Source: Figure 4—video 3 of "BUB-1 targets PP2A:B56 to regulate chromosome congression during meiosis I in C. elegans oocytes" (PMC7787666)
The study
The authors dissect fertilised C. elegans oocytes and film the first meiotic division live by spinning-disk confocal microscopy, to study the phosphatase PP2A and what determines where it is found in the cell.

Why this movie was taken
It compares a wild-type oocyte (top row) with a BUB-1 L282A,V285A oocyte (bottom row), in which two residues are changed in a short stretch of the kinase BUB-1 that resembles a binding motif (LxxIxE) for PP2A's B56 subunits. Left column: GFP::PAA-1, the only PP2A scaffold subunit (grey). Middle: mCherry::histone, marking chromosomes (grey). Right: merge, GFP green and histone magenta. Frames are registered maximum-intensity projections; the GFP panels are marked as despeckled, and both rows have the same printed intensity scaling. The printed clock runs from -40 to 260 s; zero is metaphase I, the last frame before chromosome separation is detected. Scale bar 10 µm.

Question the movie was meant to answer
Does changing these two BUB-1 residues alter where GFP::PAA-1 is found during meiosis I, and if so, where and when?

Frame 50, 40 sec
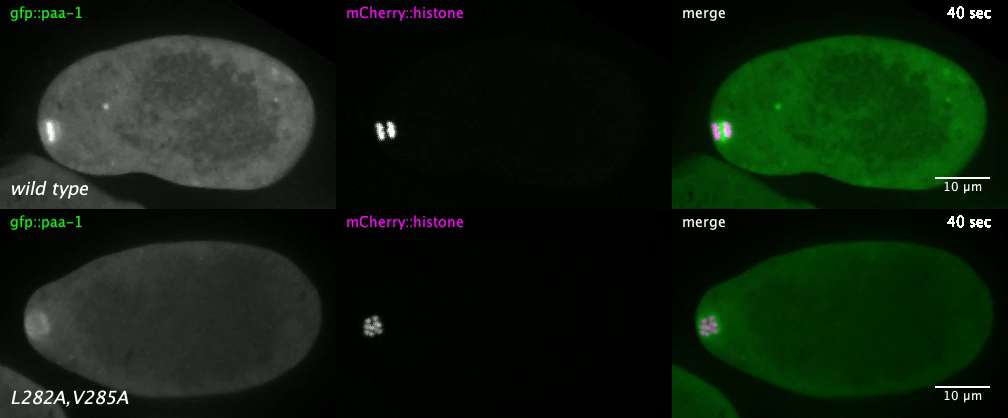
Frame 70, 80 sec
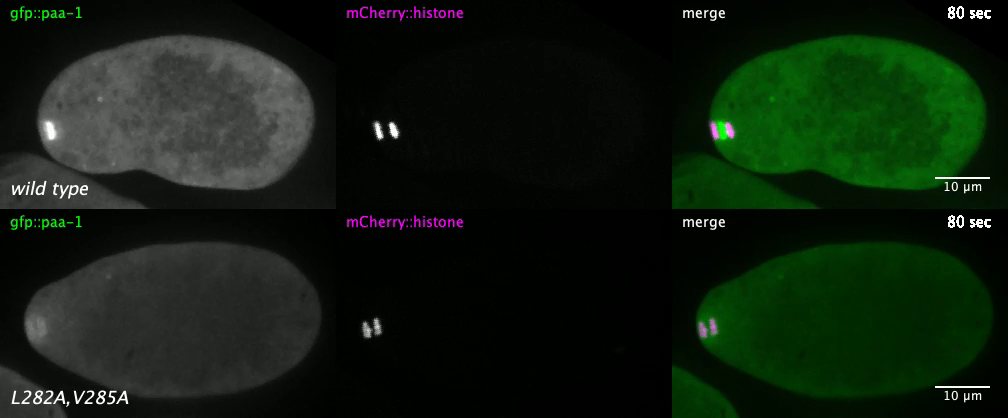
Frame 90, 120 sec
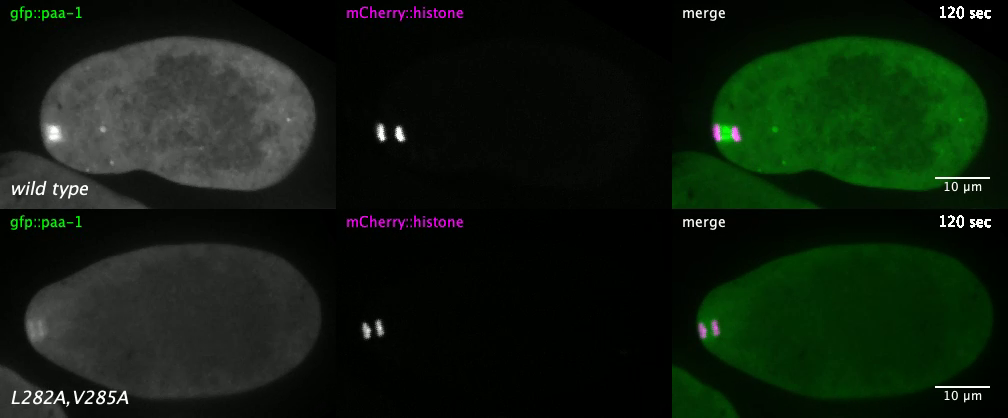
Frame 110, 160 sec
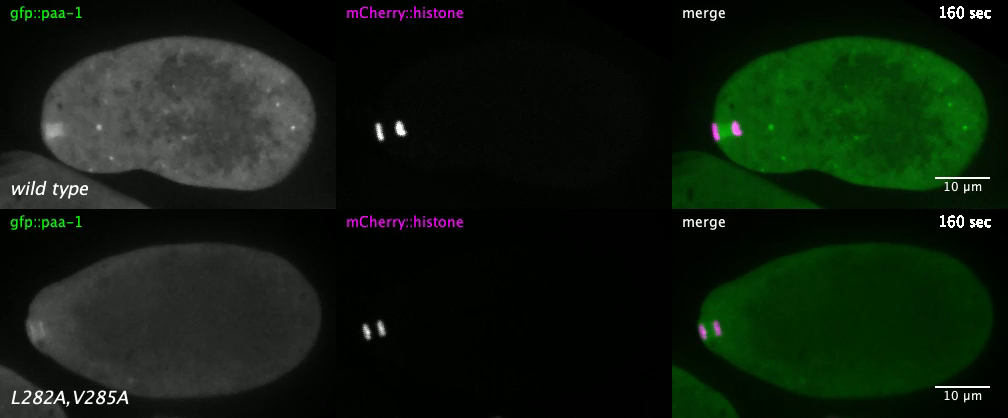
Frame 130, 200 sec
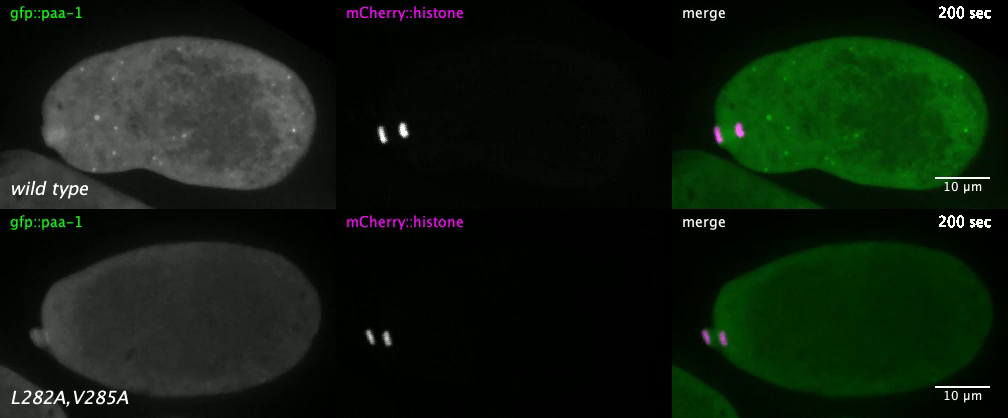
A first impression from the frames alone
A motif-independent PAA-1 pool moves from the spindle outline to paired bands on the inner faces of the separating homologues. Seen: the mutant never forms the central bar, but between 60 and 80 s its PAA-1 outline becomes two parallel bands just inside the plates. They last until about 180 s and then drop sharply by 200 s. By 160 s the level relative to cytoplasm is similar to wild type. Known: in other work CLASP (CLS-2) forms two stripes in this position while BUB-1 lies between them. Inference: PP2A may have a second anaphase docking partner on the central spindle or inner chromosome face. Wild type may have the same pool, hidden under the bright central block. An alternative is that PAA-1 fills a contracting spindle zone and looks banded only because something excludes it from the centre.

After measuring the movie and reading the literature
Leftover PP2A on separating chromosomes, already published
When the main PP2A docking motif of BUB-1 is broken, some PP2A still forms two bands along the separating chromosomes (2 of 2 oocytes checked), and the source paper already shows this and traces it to another part of BUB-1.

In C. elegans oocytes PP2A gathers between homologous chromosomes and in anaphase fills the gap between the parting plates. The movie asks what breaking BUB-1's LxxIxE motif does. The reader saw that the mutant lacks the central block but shows two PAA-1 bands just inside the plates.

First, the limits. Each genotype is one oocyte per movie. No movie removes PPTR-2 from this mutant, shows inert GFP or adds CLS-2, so the bands' molecular identity is inferred.

The bands are real. GFP peaks lie outside the plates at 20-40 s, are mixed at 60 s, and lie at or inside the plates from 80 s (140 s: GFP -4.5/+4.0 px, histone -6.5/+7.5). My earlier times were 20 s late; on the printed clock the reader's timing is right, including the match to wild type at 160 s (1.72 against 1.79) and the fall by 200 s. A two-sided dip appears at 8 of 8 time points here, 3 of 4 in a second PAA-1 oocyte, and 0 of 17 in wild type, where saturation and the central block could hide bands. The inward offset survives a zero-shift simulation on both sides in this oocyte at 140 s, but on only one side in the second. That the outline turns into the bands is not shown.

With the kinase-domain mutation K718R,D847N added, PAA-1 shows no bands (0 of 3 time points, one oocyte) and PPTR-2 is nearly flat (1 of 4, narrowly). K718R,D847N alone gives a central block (0 of 3, 0 of 4), and bub-1(RNAi) gives 0 of 10. PPTR-2 forms paired bands in the motif mutant in one movie (4 of 5); another is equivocal, because wild type scores as often (6 of 13 against 5 of 15). Also against: the S283A motif mutant shows no bands at matched separation (0 of 3), and the weaker double-mutant signal could hide a faint pair.

The source paper already reports this. It states that some PAA-1 remains on anaphase chromosomes, consistent with remaining PPTR-2; Figure 4I marks both bands with arrows, and Figure 7E plots two humps that vanish in the double mutant. Its Discussion says anaphase chromosomal PPTR-2 needs BUB-1's kinase domain but not its motif. The reader's motif-independent pool is right but published; a dock outside BUB-1 is not supported.

What is left is small: an inward placement, both-sided in 1 of 2 oocytes, resembling CLS-2 stripes described by Laband 2017. I rate the finding confirmed, already in the source paper, and of low interest.

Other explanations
1. A dock independent of BUB-1, such as CLS-2: about 8%. For: CLS-2 forms two stripes on the inner faces, and the bands sit inward in 1 of 2 oocytes. Against: no bands in the double mutant or in bub-1(RNAi), though both have weak signal and bub-1(RNAi) disrupts the spindle.
2. Contracting spindle zone with exclusion from the centre: about 12%. For: the outline pool does shrink; MDF-1 still fills the central rods in this mutant, so the centre is occupied. Against: the double mutant keeps spindle-zone PAA-1 but is nearly flat between the plates (1 of 1). No inert GFP was filmed.
3. Optical artefact (bleed-through, channel shift, cell-edge slope): about 3%. Against: opposite-sign offsets; zero-shift simulation does not reproduce them at 140 s; no matching bands from brighter wild-type histone. In the second oocyte the one-sided offset could partly be a channel shift.
4. Residual binding by the mutated motif: about 2%. Peptide binding to PPTR-2 is abolished (paper).

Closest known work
PMC7787666 (source, opened): same bands, same mutant, same explanation. Left over: a measured inward offset, both sides in 1 of 2 oocytes.
PMC5684144 (Laband 2017, opened, passages): CLS-2::GFP forms two stripes on the inner faces of segregating chromosomes around BUB-1; same place, different protein.
PMC6679583 (Pelisch 2019, opened, passages): AIR-2 moves to edges of rods with BUB-1 in the core; similar geometry.
PMC10156168 (PLK-1, opened, passages): PLK-1 on anaphase chromosomes; a putative, untested LxxIxE motif in CENP-C.

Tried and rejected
My earlier claim that the bands start at 100 s and match wild type only from 180 s came from a 20 s labelling error and is withdrawn. The earlier 180 s offset fit is dropped because simulations cannot recover it. Wild-type central-pool subtraction was not done: wild-type GFP saturates at 40-120 s. A check rows for the first mutant time point (caption text) and for the last two are plate-finding failures and ignored. PPTR-2 in Fig 4 video 2 was demoted because wild type scores as often as mutant.

